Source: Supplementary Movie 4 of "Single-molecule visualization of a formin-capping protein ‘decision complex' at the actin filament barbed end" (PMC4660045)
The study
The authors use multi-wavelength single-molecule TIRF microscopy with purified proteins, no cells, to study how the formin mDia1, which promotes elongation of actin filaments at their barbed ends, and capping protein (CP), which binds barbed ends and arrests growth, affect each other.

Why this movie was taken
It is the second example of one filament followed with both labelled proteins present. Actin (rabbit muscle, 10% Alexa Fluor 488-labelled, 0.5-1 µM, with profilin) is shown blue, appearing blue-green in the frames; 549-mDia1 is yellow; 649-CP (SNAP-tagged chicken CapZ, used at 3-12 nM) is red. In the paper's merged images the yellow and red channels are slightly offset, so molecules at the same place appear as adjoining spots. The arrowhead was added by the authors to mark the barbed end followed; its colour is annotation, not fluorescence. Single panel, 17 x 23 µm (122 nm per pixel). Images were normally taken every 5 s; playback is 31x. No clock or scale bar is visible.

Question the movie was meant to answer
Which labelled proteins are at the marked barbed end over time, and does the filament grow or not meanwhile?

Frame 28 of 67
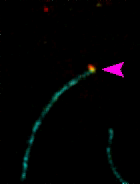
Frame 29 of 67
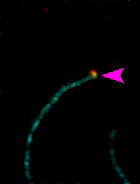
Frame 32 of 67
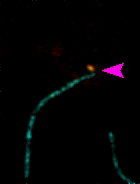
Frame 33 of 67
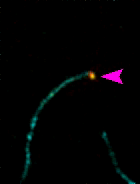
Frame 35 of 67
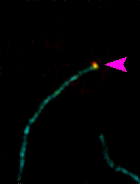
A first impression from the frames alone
MDia1 and CP share one barbed end, and growth stops completely rather than slowing. In the frames, CP adjoins mDia1 at the tip from frame 28. Both move with the end, and the length from the inner bright actin patch stays near 11.5 µm, unchanged within about 0.3 µm over some 13 intervals. At the usual 5 s per frame that limits growth to roughly 2 subunits per second or less, against about 50 before. Stepping therefore goes from full speed to near zero within one or two frames, with no visible slow phase. The simple view of overlapping sites predicts exclusion or rapid swapping. Inference: FH2 keeps its hold but cannot step while CP is present. A more speculative reading is that FH2 is locked in a closed state, not just waiting for a free site. The shared state is the subject of this study, so the tight limit on residual growth is the more useful addition.

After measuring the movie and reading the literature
Capping protein halts growth while formin stays bound
When capping protein joins the growth-promoting formin mDia1 at the tip of an actin filament, the filament stops growing within about one image although the formin stays on; this is real, but it is the paper's own main result and is already plotted there.

Formins such as mDia1 ride the growing barbed end of an actin filament; capping protein (CP) stops barbed ends. The finding is that both sit on one end in Movie 4 and growth stops outright. What the movies cannot test comes first: the state of the formin's FH2 ring. No image here reads conformation, so the 'locked closed' idea stays untested.

Occupancy. CP signal jumps between frames 27 and 28 and lasts beyond frame 50; mDia1 is lost by frame 51. Their spacing equals the channel offset with 0.3 px scatter. The shared state lasts about 23 frames.

Growth. The inner end is cut by the field edge, so visible length rises by 2 um without growth. Speckles of actin label give a sound ruler. They move from the tip at about 49 subunits/s until frame 28.0+-0.2, then stop. Over frames 28-41 the residual rate is 0.6 subunits/s (95% -0.9 to 2.1). An injected 3 subunits/s would be caught 94% of the time and 2 in 69%. A 20 s phase at a tenth of full speed is not excluded.

Other movies. Growth stopped in 4 of 4 shared episodes on 3 filaments. In Movie 5 the length holds at about 25.6 um for 44 frames (0.6 subunits/s), growth resumes when CP leaves, then stops again. Some measurements disagree with exact zero: cruder traces gave -5 to -7 subunits/s in Movie 3 and +2.5 in the second Movie 5 episode, and frames 28-50 of the main movie give -1.0. I take these as path and field-shift errors; I did not test each.

A caution: in frames 9-15 this filament nearly stops with mDia1 and no visible CP, then resumes. Arrest of a formin-bound end is therefore not by itself diagnostic of CP.

Meaning. The simplest reading is ordinary capping by CP while mDia1 keeps part of its hold; CP alone gives near-zero growth too. Both 2015 papers suggest, as hypotheses, an open or half-displaced FH2.

Print. The source states that growth with both proteins was 'uniformly zero within experimental uncertainty' and plots it in Figs 3b, 3e, 4b and Supp. Fig. 5, with N=171 complexes. Its Supp. Fig. 3 even uses a stop threshold near 0.7 subunits/s. The companion paper PMC4660058 reports the same arrest. The observation is confirmed and is the paper's own conclusion; nothing of substance is new.

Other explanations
1. FH2 locked in a closed state (about 5%, untested). Needed tests (FRET or structure of the shared end) cannot be run here. CP alone suffices to stop growth; both 2015 papers propose, as hypotheses, an open or half-displaced FH2.
2. Rapid swapping at one site (<2%). Against: both labels present throughout and no net growth; mDia1-alone periods should add actin.
3. Photodamage or surface sticking stops growth with CP merely nearby (about 3% here). For: the CP-free pause in frames 9-15, then resumption; the paper notes that some mDia1-only ends stop, possibly from photodamage. Against: timing match, 4 of 4 episodes, regrowth on CP loss. An unlabelled CP is unlikely for the pause, as labelling was about 100%, but dark CP is not excluded.
4. mDia1 has slid just behind a capped end (about 5%). For: sliding occurs. Against: spacing constant to about 0.3 px for 14 frames.
5. Field-edge clipping: real for raw length, removed by speckles.

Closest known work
PMC4660045 (source, opened): same result, same experiment, N=171. Nothing of substance is left as new.
PMC4660058 (opened): nearest independent paper. CP binds mDia1-bound ends and arrests growth while the same labelled formin stays; 30% resume fast growth; CP 'retains its capping activity'. Differs in microfluidics and mainly unlabelled proteins.
PMC10326068 (passages read): labelled mDia1+CP complexes with elongation arrested, mean lifetime 149 s; adds twinfilin.
PMC9816646 (passages read): EM of open and closed mDia1 FH2 at barbed ends without CP; does not test the shared end.

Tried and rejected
Raw contour length in the main movie (clipped end; false 2 um rise). Frames 27, 44, 45, 47, 53, 62 and 64 mistraced for total length, so tip-referenced speckles were used; frame 27's far-speckle fit failed (-40 px) and the whole-profile value was used. First Movie 5 trace from an anchor at the crossing (5.1 su/s) replaced by a full-length trace (0.6 su/s). Slow phase in frames 28-33: 3.5+-4.2 su/s, not significant. Reading the negative slopes in Movie 3 and in main frames 28-50 as shrinkage: not adopted; path error is likelier, but this was not tested separately. Frame 41's bright background looks like a contrast or focus glitch before the field shift.

